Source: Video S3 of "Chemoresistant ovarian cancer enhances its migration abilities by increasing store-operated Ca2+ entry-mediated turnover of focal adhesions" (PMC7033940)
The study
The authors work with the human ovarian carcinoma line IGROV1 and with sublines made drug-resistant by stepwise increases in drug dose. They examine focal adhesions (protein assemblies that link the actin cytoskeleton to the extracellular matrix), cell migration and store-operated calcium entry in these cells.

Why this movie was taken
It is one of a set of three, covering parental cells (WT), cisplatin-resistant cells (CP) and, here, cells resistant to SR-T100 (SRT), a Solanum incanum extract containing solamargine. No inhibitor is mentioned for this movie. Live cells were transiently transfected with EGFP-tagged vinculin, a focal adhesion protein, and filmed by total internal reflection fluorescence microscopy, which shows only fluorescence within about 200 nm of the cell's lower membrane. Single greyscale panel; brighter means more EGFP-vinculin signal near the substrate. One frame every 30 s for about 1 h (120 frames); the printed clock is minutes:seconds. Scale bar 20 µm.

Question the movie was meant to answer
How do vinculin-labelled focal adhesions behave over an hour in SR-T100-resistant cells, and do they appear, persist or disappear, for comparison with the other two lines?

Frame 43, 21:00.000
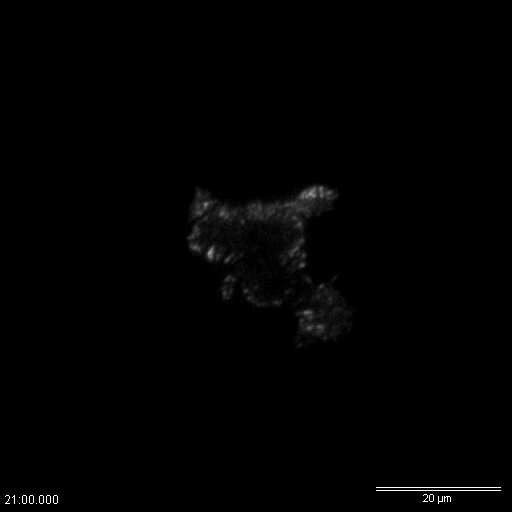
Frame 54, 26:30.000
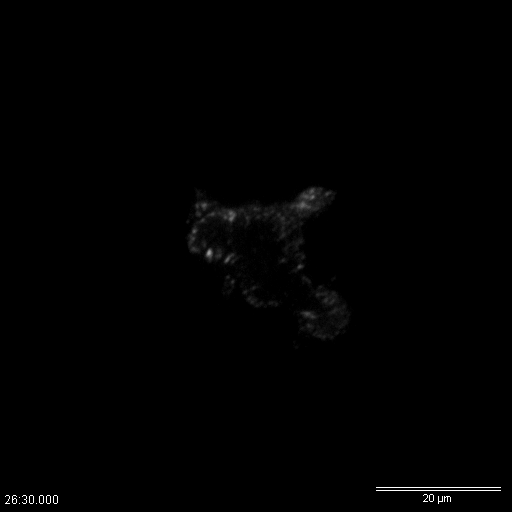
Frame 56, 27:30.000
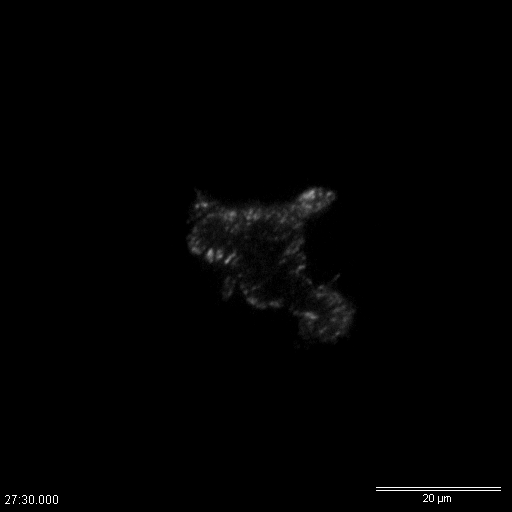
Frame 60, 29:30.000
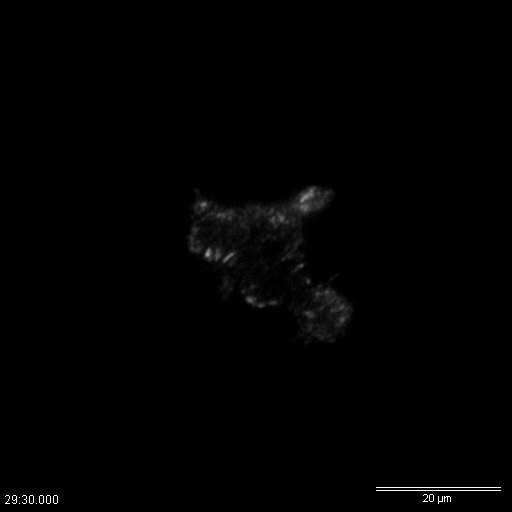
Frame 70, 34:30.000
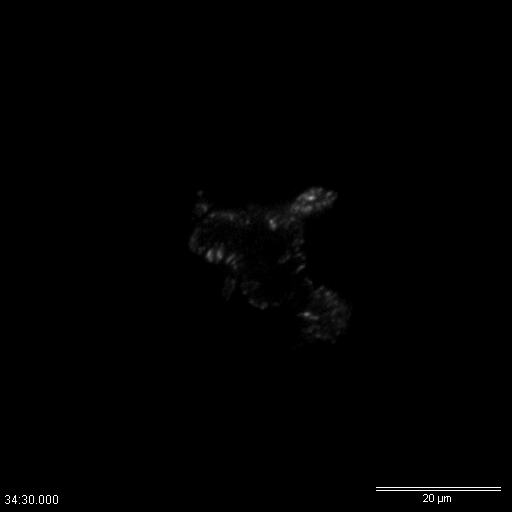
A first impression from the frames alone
Reinforcement passes along the margin as an ordered relay, not just back-and-forth exchange. Seen: one slim adhesion leads near the outermost point at 20:00-26:30, three parallel ones share the lead by 27:30-34:00, a compact spot further along appears by 44:00, a row reaching toward the lower rim stands at 49:00-52:30, and by 59:30 the outermost plaque has faded while the pieces nearer the lower rim are clearest. By eye, the strongest group shifts about 5-6 µm along the margin in 40 min, more than the slight common drift. My notes called this load exchange between neighbours; the net order suggests direction. Inference: as outer adhesions and the far corner release, each next actin bundle inward may take the load, or assembly may spread along the edge on its own. The local swaps at 22:00-24:00 show that the order is not strict.

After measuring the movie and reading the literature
Adhesion strength steps along one cell edge
In one drug-resistant ovarian cancer cell, the strongest attachment points shifted about 4-5 micrometres along one edge in the last 40 minutes because different fixed spots took the lead, but the order is borderline and shifts this large also occur in 3 of the 4 other movies, so a relay is not shown.

A crawling cell holds the glass through focal adhesions, and vinculin accumulates in those being built or strengthened. The first reader saw the strongest vinculin pass in order along one margin and suggested that load moves from bundle to bundle. The tests that would show load (actin, traction force, laser cutting) cannot be run on these movies, so that part is untested.

The shift itself is real, on one margin of one cell. A wobble-corrected kymograph shows fixed lanes. Strength moves 3.8 µm by centroid or 5.1 µm by a fit over the last 40 min, while tracked plaques move only 0.4-0.6 µm. Different sites take the lead; nothing slides.

The order is weaker. Across seven lanes rank order is 0.89-0.96, but two of these peak before the claimed period and the margin was picked because it looked ordered. For the five claimed lanes p is 0.04-0.12, and including the lower rim breaks the order. One plaque strengthens out of turn, and a second row forms inward.

Nor is such a shift rare. Drifts of at least 5 µm per hour occur in 3 of the 4 other movies and in 28% of windows on this cell, where this margin gives 6.7. An automated search for ordered lanes here does not beat shuffled order. Two cautions: automatic outlines match this margin imperfectly, and this movie does have more drift and spatial ordering than the others, so something beyond average turnover may be at work.

Shape change is the likely source. The upper-left corner weakens near 16 min and is gone by 38 min, and the outermost lane falls alongside it. The 6 and 9 µm plaques then weaken at 40.5-42 min and a spot at 10.4 µm trebles at 42.5 min. This suits load transfer, but is one event. None of five adjacent lane pairs trades slowly, though one opposes on the fast scale and more distant pairs are anticorrelated. Late gain near 12-13 µm may partly be membrane nearing the glass.

The source paper reports faster pooled turnover and, in the text and figures read, no spatial order. The nearest opened work, adhesive actin waves, describes zones more than ten times faster and independent of the edge.

Verdict: a lateral shift by turnover of fixed plaques is confirmed once; an ordered relay is borderline, its mechanism untested. Ordinary turnover on a cell abandoning a corner explains it best.

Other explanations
1. Load handed inward after the corner releases: about 0.15. For: timing (one event); slow anticorrelation 6 vs 10.4 µm -0.57, 6 vs 12.6 -0.42, 3.3 vs 10.4 -0.68; fast 9.1 vs 10.4 -0.57. Against: of five adjacent lane pairs none is slowly anticorrelated (0.0, 0.15, 0.45, -0.02, 0.75); A and C fall together. Untested: force, actin.

2. Assembly spreading along the edge by itself: about 0.12. For: D then the 12.6 µm lane rise (42.5, 49 min). Against: 9.1 µm rises before 7.5 µm; lanes at 15-17 µm peak early (24-30 min). Also, the 49 min rise coincides with loss of the upper-right corner (steps 46-50.5 min).

3. Sliding of one set: under 0.03; tracks move 0.4-0.6 µm.

4. Drift, focus, contact or display: about 0.1. Background steps near 15 min and dim frames 71 and 79 are real, but the shift survives three normalisations. Diffuse signal in the gap near 12-13 µm rises from about 5 to 24 late, so part of the gain there may be membrane nearing the glass.

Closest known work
Nearest opened: PMC3206032 (passages), adhesive F-actin waves by TIRF in U2OS. Same: a vinculin-containing adhesion zone moves by assembly and disassembly. Differs: independent of the cell edge, 1.61 µm/min, about 7 min lifetime; here about 0.1 µm/min along an edge with plaques lasting tens of minutes.

PMC2535565 (opened, passages): new adhesions form forward as the edge advances. Same: net advance by new sites. Differs: front-back, over minutes.

PMC7033940 (opened): same movie, pooled faster turnover, no order.

Abstract only: PMC8610420 (stationary adhesions added in order along one treadmilling stress fibre, Drosophila); PMC3580286 (vinculin, force-dependent recruitment and spatiotemporal coordination).

Left as new: only a slow lateral shift in rank among fixed plaques along one margin, seen once. Ten searches (title and abstract) did not return it; that is weak evidence of absence.

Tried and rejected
Sliding. Whole-body registration (contaminated by corner retraction). Plane fit of spot timing: significant at the outer part of this margin (p 0.00-0.05), absent at the inner part (p 0.12-0.95). Automated boundary rank test: not above shuffled order in the main movie (P 0.27), WT, S2 or S5; S4 P 0.03 on 12 lanes. Circular-shift p for displacement (0.002) rejected as evidence, too lenient. Edge advance into the gap: threshold confounded by the neighbouring patch. First crop misplaced. Neighbour B not tracked reliably.

